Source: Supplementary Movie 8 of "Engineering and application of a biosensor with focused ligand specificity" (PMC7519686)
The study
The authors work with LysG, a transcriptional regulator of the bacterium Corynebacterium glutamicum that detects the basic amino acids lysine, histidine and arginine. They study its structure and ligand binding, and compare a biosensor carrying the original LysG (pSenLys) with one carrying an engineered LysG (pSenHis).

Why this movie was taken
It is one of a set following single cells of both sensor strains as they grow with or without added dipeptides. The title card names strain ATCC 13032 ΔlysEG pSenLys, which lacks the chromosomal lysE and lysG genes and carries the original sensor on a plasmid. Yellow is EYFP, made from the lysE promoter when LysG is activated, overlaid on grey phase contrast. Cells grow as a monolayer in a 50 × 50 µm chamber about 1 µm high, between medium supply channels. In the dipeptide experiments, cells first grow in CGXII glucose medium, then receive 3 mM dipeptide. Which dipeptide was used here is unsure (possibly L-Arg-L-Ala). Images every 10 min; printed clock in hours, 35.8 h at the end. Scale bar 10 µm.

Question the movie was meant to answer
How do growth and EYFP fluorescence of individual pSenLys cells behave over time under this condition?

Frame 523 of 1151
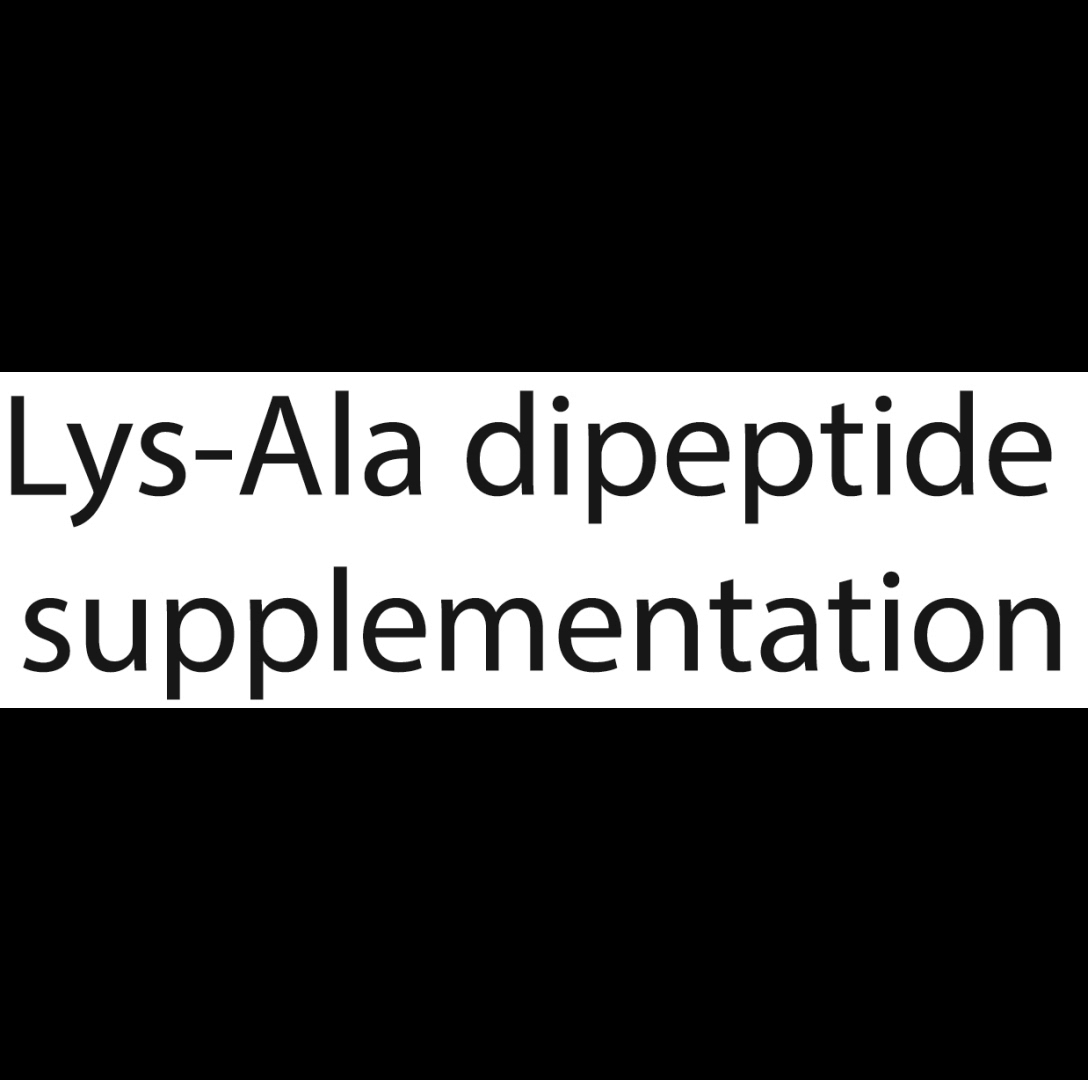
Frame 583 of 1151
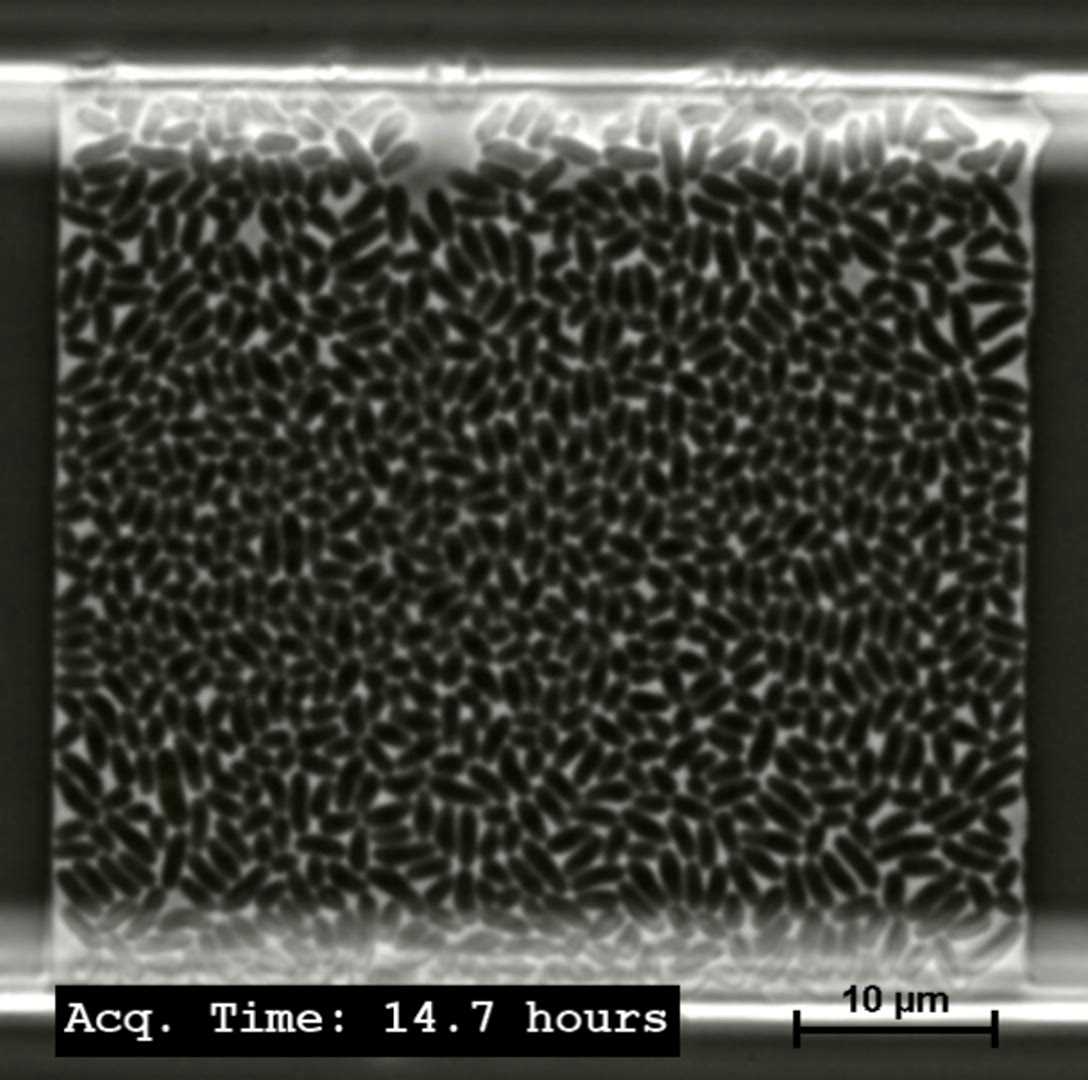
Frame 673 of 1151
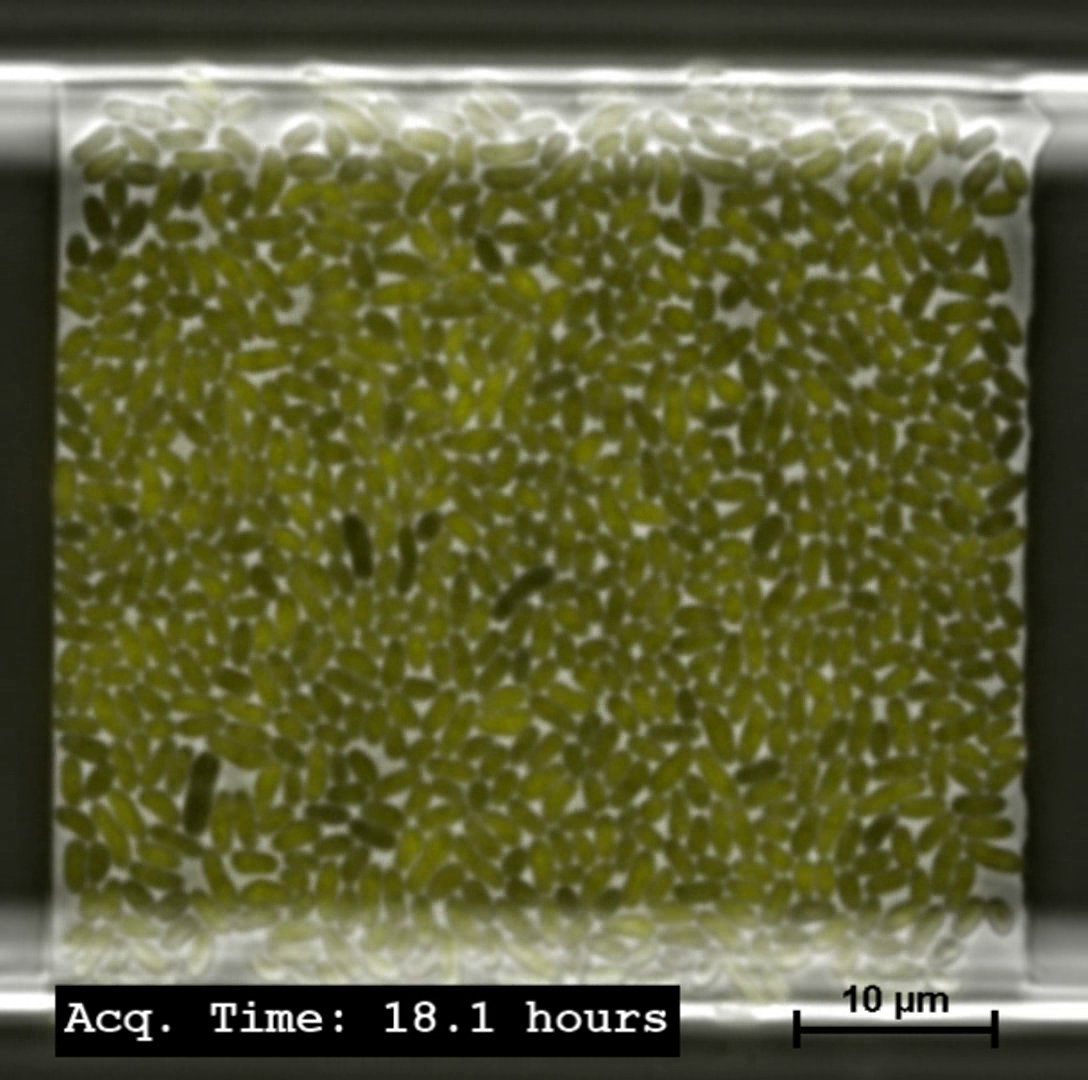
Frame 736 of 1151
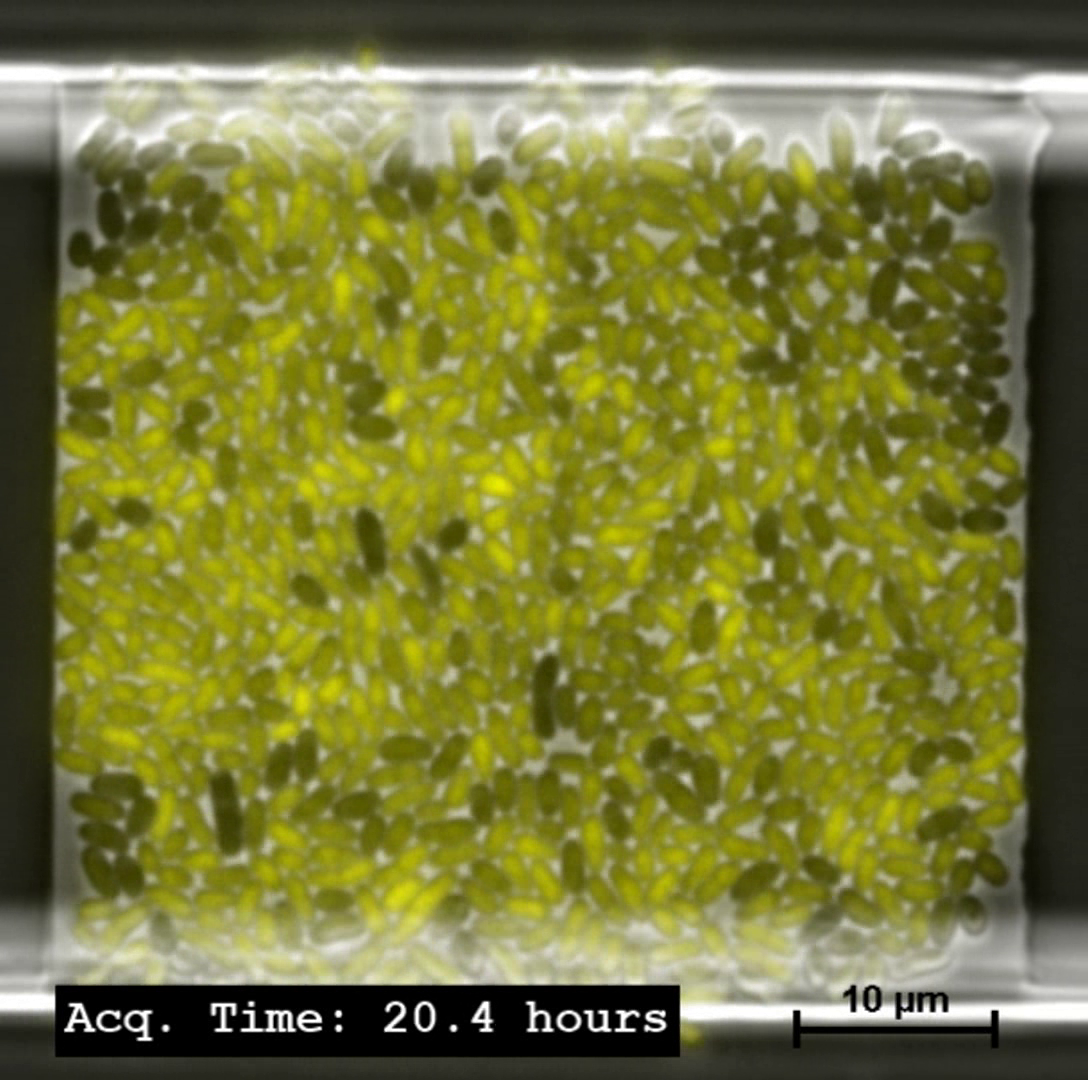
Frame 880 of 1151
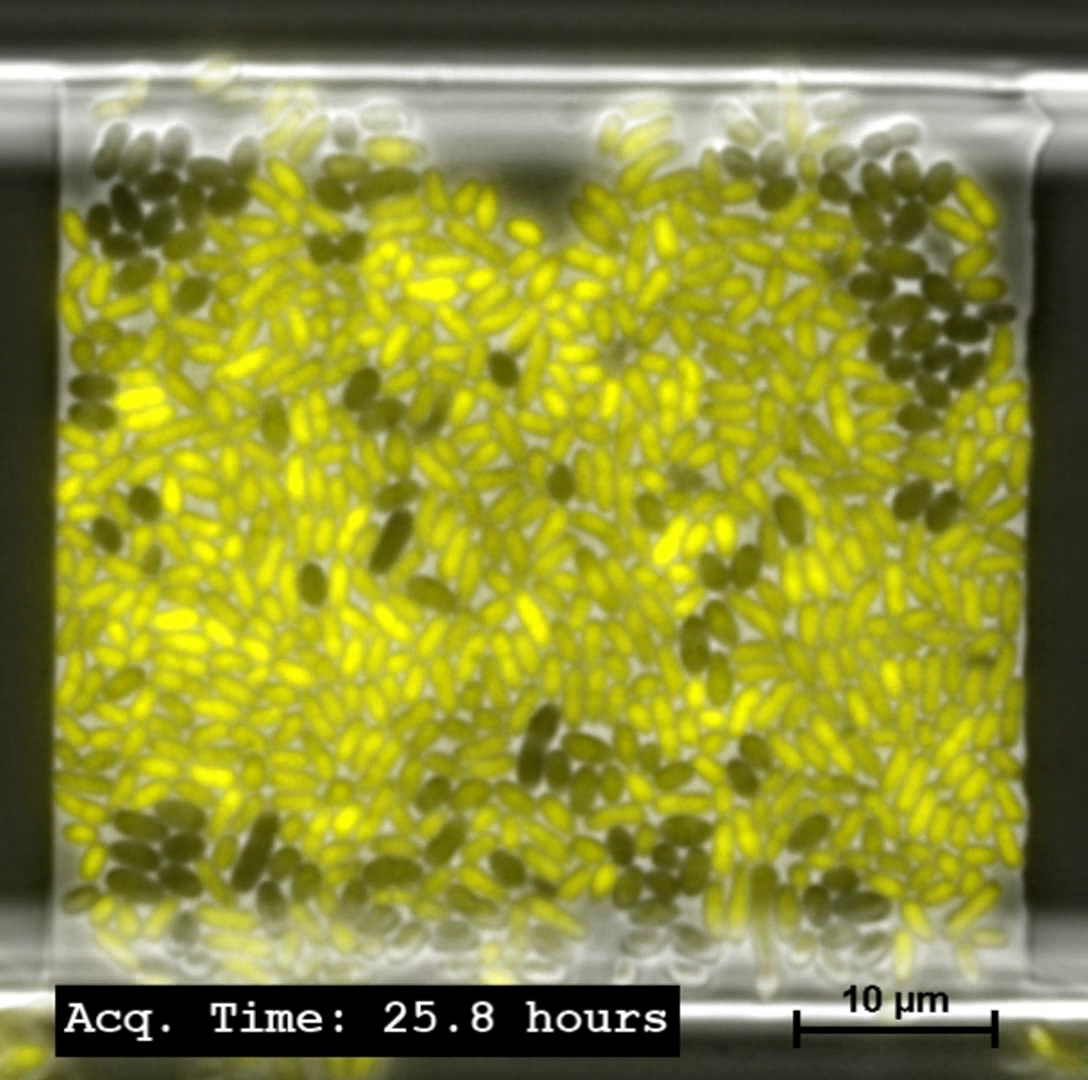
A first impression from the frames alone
Best-supplied cells arrest most, while crowded interior cells become the bright growers. At 17.4-18.8 h the dim, plump cells already concentrate along the periphery, and interior cells become the brightest. Before the peptide, peripheral cells were longer and probably better fed, while interior cells were short and probably limited. This suggests that growth or uptake state at the moment of Lys-Ala arrival may set fate: fast-importing cells overshoot into lysine arrest, while limited cells load slowly and adapt. The pattern appears before several hours of outflow could have sorted the cells, although retention in corners probably strengthens it later. Peptide depletion with depth is a simpler rival, as it would spare the interior without any role for prior growth state.

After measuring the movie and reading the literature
Stalled cells gather at edges; cause unsettled
In one movie of sensor bacteria given Lys-Ala, 44 of 109 cells near the channel mouths but only 12 of 294 in the middle were dim ten hours later, and the movie cannot tell whether feeding, peptide exposure or trapping put them there.

The test this idea needs, growth of each cell before peptide arrival set against its fate, could not be run: cells move too far between frames. Cause is therefore unsettled.

The title card gives the condition, pSenLys with Lys-Ala after 14.7 h. Most cells brighten. A minority stalls: tracked dim cells have almost the same EYFP as bright ones at about 16.8 h (27, n=26; 32, n=8), then level near 60 while bright cells reach 129, and widen from 1.10 to 1.37 um. Division and viability were not measured.

The edge pattern is real later: 44 of 109 cells near the mouths against 12 of 294 in the centre at 24.8 h, at all three thresholds tried. Earlier it is mixed. At 17.4 h there is no concentration (3/129 against 3/382). At 18.8 h strongly dim cells are mainly in corners (8/15) and at the right wall, with 1/88 along the mid-mouths. But milder signs are already there: 11/88 by a looser threshold, and 13/73 plump cells against 8/172 in the mid-centre. The looser dimness is not clearly above His-Ala (5/89, p=0.12). So the first reader was partly right about the mouths.

In Arg-Ala the dim edge appears sooner, 54/117 against 34/305 at 17.6 h, but wide cells there have no mouth bias. His-Ala has no lasting dim class in either strain (2/132 and 3/132 at the edge at ~25 h). pSenHis with Lys-Ala is too dark, and its wide cells are central late (57/162 against 13/61), against a general edge rule.

Longer edge cells before the switch fit the growth-state idea (1.94 against 1.73 um), but His-Ala shows the same trend, and tracked dim cells were not longer. Flow moves cells outward. Of 36 edge dim cells, 16 could be traced to about 18 h, 13 of them beside side walls, and only 1 of 14 mid-mouth dim cells was traced from deep inside. Retention at walls is likely; transport from the interior is barely shown. The right-left wall difference (7/20 against 1/37) fits neither simple depth nor feeding.

I favour basic amino acid overload plus exposure and retention, about 55%. The paper's Fig. 3 shows the dim cells but its text calls the Lys-Ala response homogeneous. Position-dependent drug response in fed traps is known. What remains is a local case with an open cause.

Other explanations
1) Growth or uptake state at peptide arrival sets fate. Needs cell-by-cell elongation before 14.7 h, controlled for depth; could not be run. For: mouth cells longer (1.94 vs 1.73 um); right-wall interior cells slightly longer than left (1.78+-0.03 vs 1.67+-0.03); early plump mid-mouth cells (13/73 vs 8/172). Against: same length gradient in His-Ala without stalling; tracked dim cells not longer at ~16.8 h (n=26 vs 8); strongly dim mid-mouth cells only 1/88 at 18.8 h. ~18%.
2) Peptide exposure or depletion with depth alone. Needs local peptide measurement or a tracer; none exists. For: Arg-Ala early mouth bias. Against: wall asymmetry. ~22% alone.
3) Retention and sorting alone. Needs complete tracks; only 16 of 36 edge dim cells traceable. For: 13 of 16 beside walls; late mid-mouth rise. Against: cells turn dim in place (F equal at ~16.8 h); little evidence that mid-mouth dim cells came from deep (1 of 14). ~12% alone; probable contributor.
4) Optics or display. Explains a ~10% edge dip seen in His-Ala and perhaps part of the threshold-0.7 excess; saturation <=0.3%. <3% for the dim class.

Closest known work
Nearest opened: PMC9093743, E. coli traps where nutrient-rich edge cells grow and are suppressed by tetracycline while dormant interior cells adapt and tolerate a later pulse. Same: position-dependent supply changes the response to an inhibitory load. Differs: antibiotic, exporter-based resistance, measured growth front.
PMC5481542 (opened): models solute gradients in C. glutamicum monolayer chambers and cites slower growth at colony centres. Differs: no peptide, sensor or stalling.
PMC7519686 (source): Arg-Ala heterogeneity, no position.
PMC6624017: not opened (search hit), yeast monolayer glucose landscapes.
Left as new: only the location and time course of stalled, dim cells in exporterless C. glutamicum under Lys-Ala and Arg-Ala. LysE as a valve against lysine overload is established knowledge, not opened here.

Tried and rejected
Pre-switch growth by image correlation: too weak. Backward tracking of all cells: losses are biased to fast or interior cells, so used as examples. 'Early dim cells only in corners': rejected as too strong after the threshold and width tests. Edge EYFP dip at 17.4 h as a specific effect: rejected, His-Ala shows it. pSenHis + Lys-Ala as a repeat by width: not supported. Dim fractions before induction: noise about zero, ignored.

